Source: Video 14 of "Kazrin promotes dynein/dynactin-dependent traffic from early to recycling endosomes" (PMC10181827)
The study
The authors knock out kazrin, a vertebrate protein, in mouse embryonic fibroblasts (kazKO MEFs), put back GFP, GFP-kazrin C or a truncated GFP-kazrin C, and test what kazrin does in the traffic of internalised material through endosomes.

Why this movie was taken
It is one of a set comparing endosomes between cell types. These kazKO cells express low levels of GFP-kazrin C-Nt, which lacks the C-terminal region (amino acids 161-327) predicted to be intrinsically disordered. Cells were loaded at 16 °C with Texas Red-transferrin so that it collects in early endosomes, then imaged live immediately after the shift to 37 °C. White signal on black is Texas Red-transferrin; the GFP fusion is not described as shown. Four separate magnified fields sit side by side, each 12.8 × 12.5 µm. Each image is a maximum intensity projection of a spinning-disk confocal Z-stack, one every 3 s for about 90 s (about 30 distinct images; file frames are repeated). There is no printed clock or scale bar, and the direction of the cell centre is not marked.

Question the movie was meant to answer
How do transferrin-loaded endosomes behave over time in cells that have only the truncated kazrin C?

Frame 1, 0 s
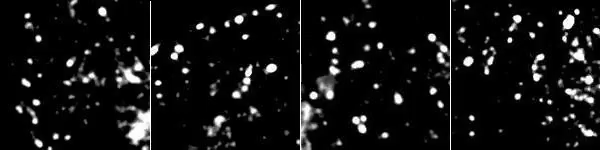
These fibroblasts take up Texas Red-transferrin bound to its receptor through clathrin-coated vesicles, which deliver it to early endosomes. In mammalian cells generally, early endosomes fuse with one another, the acidic lumen strips iron from transferrin, and the receptor with its ligand returns to the surface, either directly or through recycling endosomes near the nucleus. Dynein pulls endosomes inward along microtubules and kinesins pull outward. At 16 °C cargo still enters but onward transport stalls, so warming to 37 °C releases a loaded cohort. The experiment asks whether kazrin C lacking its predicted disordered C-terminal region can support that traffic in cells with no other kazrin.

At the start, transferrin sits mostly in separate, rounded endosomes, many roughly 0.5-1 µm across, dispersed through all four fields, as expected just after the block. Fainter, smaller puncta between them are probably small endosomes or transport vesicles carrying less cargo. Some endosomes line up in short chains, as in the close-up, and others crowd into irregular masses at the edge of some fields. Chains could be endosomes docking, tubulated endosomes or neighbours on one microtubule, though projection can also superimpose endosomes at different depths. The first field's masses are the outer part of a dense transferrin cluster near the cell centre, which a companion whole-cell recording of the same cell shows; this is probably the juxtanuclear recycling region. For the other fields the cell centre is unmarked. A single frame cannot show motility or fusion.

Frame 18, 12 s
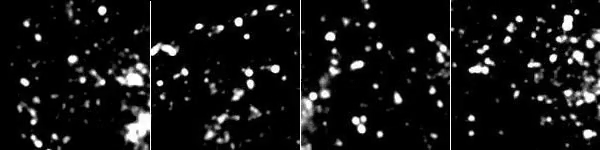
Warming has left the endosomes mobile, but unevenly so. In the second field, a large rounded endosome stays beside a smaller partner until 8 s. By 10 s a continuous, bent transferrin-filled structure spans the roughly 2 µm to the endosome at the field edge, and at 12 s a narrowing marks it. A move that fast suits motor-driven transport or membrane stretching along a microtubule, but the join could be docking or overlap rather than fusion. Just below, another endosome elongates and then has a small, bright body beside it, possibly a recycling tubule or a passing vesicle.

In the fourth field, a large endosome shifts toward its neighbours and lengthens against them. The second field's chain changes in both directions: at one end its members part into separate bodies, while the two at the other end, bridged by a faint strand at about 7 s, close into one irregular body by 12 s. That favours neighbouring endosomes, some of them docking or fusing, over one stable tubule. The first field's masses keep joining and parting, so they are probably crowded, dynamic endosomes.

By contrast, the third field's touching trio hardly moves and stays three bodies, so contact alone does not bring fusion here within 12 s.

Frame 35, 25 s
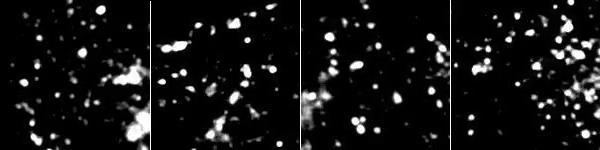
Endosomes keep meeting and parting, but few contacts have clearly become stable fusions. In the second field, the bent structure leaves the field edge, compacts by 17 s, stretches by 19 s, then shows two lobes joined at a waist through 25 s. That weakens simple fusion into one body and favours docked endosomes or one being pulled apart. Along that field's upper row, two endosomes about 1.3 µm apart at 22 s have met as one notched body by 25 s, a possible fusion just beginning. In the fourth field, a small endosome presses against a large one at 19-22 s, then the contact loosens.

Tubulation is brief: a large fourth-field endosome extends a process of about 1 µm at 17 s, mostly gone by 19 s. It probably retracted or pinched off; no carrier can be followed.

In the first field, an endosome elongates, shifts about 1 µm and rounds up. A smaller one joins the irregular mass by 22 s, on the side facing away from the cell centre, but by 25 s the link has thinned to small beads, which favours tethering over fusion. Near the still-unmerged third-field trio, another endosome moves away and returns, consistent with opposing motors or a flexible tether.

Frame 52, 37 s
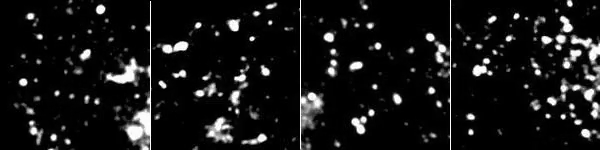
Endosomes keep joining and separating after warming, and the second field's upper row gives the best fusion candidate so far. The pair that met there at 25 s is a smooth oval by 28 s and one rounded body a little over 1 µm across at 31 s, still single at 37 s. In the fourth field, one endosome lengthens by 29 s, becomes two-lobed at 33 s and resolves into two bodies by 37 s. This could be fission or the parting of docked neighbours. Below it, two small endosomes touch at 35 s and form one compact oval at 37 s, another candidate, though overlap in projection remains possible.

Transferrin-filled extensions are still short-lived: a process roughly 1 µm long beside the fourth-field cluster at 33 s is largely drawn in by 35 s. In the third field, a faint arm linking the irregular mass to a chain of endosomes thins, then disappears, probably by retraction or breakage.

At the second field's lower edge, an endosome jumps about 1 µm between 35 and 37 s and meets an elongated neighbour, suggesting motor-driven movement. That field's waisted pair remains two-lobed. In the third-field trio the dark gap between the two larger members fills by 35 s, leaving a bilobed body beside the smallest member, which looks like tight docking or slow, incomplete fusion.

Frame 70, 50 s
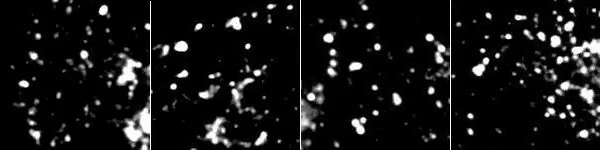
Endosomes still pass between contact, stretching and separation, and the second field's waisted pair now shows how such a contact can end. It looks nearly continuous at 41 s, narrows again, and by 50 s is a large rounded endosome with a clear gap to a fainter partner. That favours docked endosomes parting, or fission, over lasting fusion. At the field's lower edge, the endosomes that met at 37 s draw into one compact body by 41 s, then string out again from 47 s. The merged body in the upper row stays single to 44 s, puts out a short arm by 47 s and has a second lobe at 50 s.

The fourth field's crowded region is busiest. Neighbouring endosomes gather into a body about 1.5 µm long by 44 s, which then extends a thin arm toward a larger endosome. At 50 s the arm still bridges them, while a small body lies separate at the other end. Opposing motor pulls could do this, but membrane continuity is unproven. Above, a small endosome touches a larger one at 48 s and only one rounder body remains at 50 s, a plausible fusion. The small pair that joined at 37 s stays one round body, which strengthens that candidate.

In the third field, a fourth endosome touches the smallest member of the trio at 44 s, then withdraws, so tethering there seems reversible; the trio's two larger members stay joined as a bilobed body.

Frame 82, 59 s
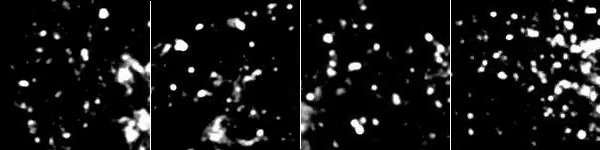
Endosomes are still exchanging partners, and separation and merger both occur in the fourth field. Away from the crowd, a large endosome broadens by 53 s and divides into a dimmer and a brighter part by 56 s. The brighter part then moves about 1 µm off in 3 s, a speed that suits a motor, leaving smaller bodies behind. That could be fission or undocking. Nearer the crowd, two endosomes about 1 µm apart join end to end at 56 s and compact into one shorter body at 59 s, a good fusion candidate, although a small body now lies beside it.

The arm bridging that cluster at 50 s is gone by 53 s, so the link was temporary; separate endosomes then line up across the gap. In the second field, the merged body in the upper row resolves into a bright and a dim lobe, so even a join lasting some 20 s may come undone. Below, an elongated endosome becomes a beaded chain, then a thin arc nearly 3 µm long ending in a round body, probably a pulled tubule or strung-out endosomes.

In the third field, a dim endosome leaves the irregular mass and travels nearly 2 µm from it by 59 s, the clearest directed run so far and probably motor-driven. A faint arm is visible there only at 56 s, and the trio's larger two stay joined beside the third.

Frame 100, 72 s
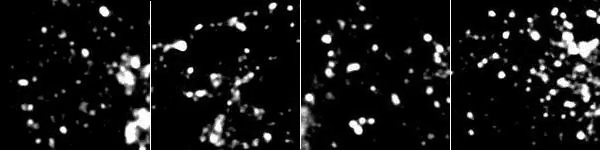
Endosomes go on docking and releasing, and the fourth field again gives the clearest signs of fusion. Below the crowd, two small endosomes come together as one elongated body at 65 s, which stays joined as a compact oval through 72 s. Nearer the crowd's upper side, the body that formed end to end at 56-59 s changes shape but remains single through 72 s, so it is now the stronger candidate. In the middle, an arched string about 2 µm long straightens at 63 s, leaves a small endosome behind by 65 s and compacts to roughly half its length, as merging or tension release would do.

Other joins remain reversible. The second field's separated pair reconnects by 72 s through a tapered neck, so they were probably still tethered or sharing a microtubule. In that field's upper row, the dim lobe stands apart from the bright one at 68 s and touches it again at 72 s. The thin arc breaks into separate bodies, favouring strung-out endosomes or a fragmenting tubule over one stable tubule.

In the third field, the dim endosome stops about 2.5 µm from its starting point by 65 s, then reverses and retraces most of the path by 72 s. Such an out-and-back run suits opposing motors on one track. The fourth endosome drifts away, then returns to the trio's edge by 72 s without joining it.

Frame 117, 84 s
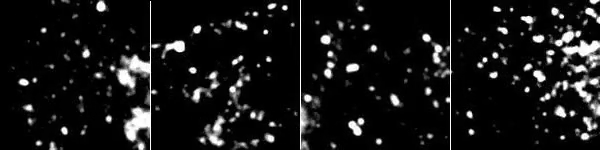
In the fourth field, docking and release continue within seconds. Two endosomes linked by a thin strand at 76 s become a row of three by 78 s; at 84 s one stands apart while the other two form a single lobed body. Nearby, an endosome breaks into a beaded bridge to its elongated neighbour, and the beads then regroup, which suits tethered endosomes or a pulled tubule.

The compact oval formed below this crowd touches two small neighbours at 78 s, and by 81 s the nearer one is no longer separate: the oval is longer, reaches to where it lay, and compacts again by 84 s about 1 µm from its position at 72 s. That looks like a second fusion, or tight docking. The body that formed at 59 s stays single through 84 s. In the first field, a touching pair closes into one body by 76 s but keeps a notch, so its contents may not have mixed.

The third field's fourth endosome leaves the trio by about 1.3 µm in one 3 s step after 78 s, as motor pulling or tether release would allow; the trio's larger two remain a bilobed body and the smallest stays distinct. The second field's necked pair stays linked throughout. Truncated kazrin C therefore coexists with motility and probable fusion, but without control cells neither rate can be judged.

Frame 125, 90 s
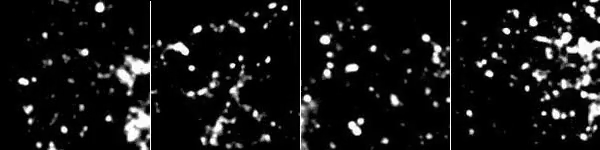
Endosomes are still docking, stretching and parting as the recording ends, with no sign of settling. In the fourth field, the body that had been single since 59 s elongates by 87 s to meet a neighbour, then draws back by 90 s to a rod about 1.5 µm long with a narrow gap, as if pulled out while tethered. Just below it, two small endosomes join at 87 s and form one oval by 90 s, another fusion candidate. A nearby two-lobed body compacts, then loosens into an irregular cluster.

From 87 s the compact oval below the crowd has a small body beside it again, similar in size to the one it seemed to take in at 81 s. Either fission followed within about 6 s or the two had only docked.

In the second field, the necked pair becomes an elongated body with a thin tail, favouring a tether or membrane tubule. The third field's trio ends as two larger members joined but still bilobed, with the smallest distinct beside them. Endosomes with truncated kazrin C therefore move and meet readily, but lasting fusion into one rounded body looks uncommon here. Whether that is a defect needs the matched cells.

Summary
Receptor-bound transferrin enters early endosomes by clathrin-mediated endocytosis. In mammalian cells generally, these endosomes fuse, mature and are moved along microtubules, while carriers return the receptor to the surface. The 16 °C block holds cargo early in this route, and warming releases it.

At 0 s most transferrin sat in separate, rounded endosomes, with irregular masses at some field edges. By 10-12 s some endosomes were moving and stretching. Through 90 s they repeatedly docked, elongated and parted, with jumps of about 1 µm in 3 s (35-37 s, 56-59 s, 78-82 s) that suit motor transport. One dim third-field endosome ran about 2.5 µm out and most of the way back between 50 and 72 s. Transferrin-filled extensions usually lasted only seconds.

Probable fusions were few and often reversible. In the second field, a pair merged at 25-31 s, then split into a bright and a dim lobe from 50 s. In the fourth field, joins at 35-37 s and 48-50 s were followed only briefly, one at 56-59 s stayed single to the end, and one at 65 s seemed to take in another endosome at 81 s and release it by 87 s. The second field's waisted pair separated by 50 s and reconnected by 72 s. In the third field's trio, the two larger members closed their gap by 35 s but stayed bilobed. Activity showed no decline by 90 s.

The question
The movie answers the question partly. Endosomes with only truncated kazrin C are mobile and meet often, but most contacts loosen or stay unresolved, and many small, separate endosomes remain at 90 s. The third-field trio shows contact without complete merger; the second-field pairs show reversible joining. Brief contact need not be failure: in HeLa cells, Rab5 vesicles make short kiss-and-run contacts with sorting endosomes (PMC9359993).

This movie cannot show whether the truncation fails to restore kazrin function. In the study's matched fields, the count of distinct endosomes fell in all four full-length kazrin C fields (mean about 51 to 43), but not consistently with GFP alone (49 to 47) or here (52 to 54). That hints at incomplete rescue, but with four chosen fields each, focus and bleaching could contribute. For the first field, the whole-cell recording shows that the masses belong to a central cluster, whose share of nearby transferrin did not rise over 90 s (0.45 to 0.42). Direction stays unknown in the other fields. Projection, clipped brightness and 3 s sampling leave docking, overlap and fusion hard to separate.

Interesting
1. Mobility differs between fields: third-field endosomes, apart from two movers, largely hold their positions (correlation between successive images 0.95), while the fourth field is reorganised (0.77). This could reflect local microtubules, tethering or construct level. The difference is clear; its cause is a guess. Track endosomes with labelled microtubules and measure GFP per cell.

2. Fourth-field transferrin signal on the crowded side rises about 70% between 0 and 90 s, while it falls slightly on the sparse side, where a large endosome gives way to smaller ones. Some directed transport may therefore persist without the C-terminal region. Confidence is low to moderate, because focus drift or clustering could contribute. Mark the nucleus and centrosome, track in 3D, and inhibit dynein.

3. In the second field, several rounded endosomes give way to beaded strings and branching strands by 50-90 s. Sorting tubules may form but fail to resolve, or small endosomes may share microtubules. The pattern is moderately clear; membrane continuity is unknown. Photobleach one bead to test for refilling, label sorting nexins, or use correlative electron microscopy.

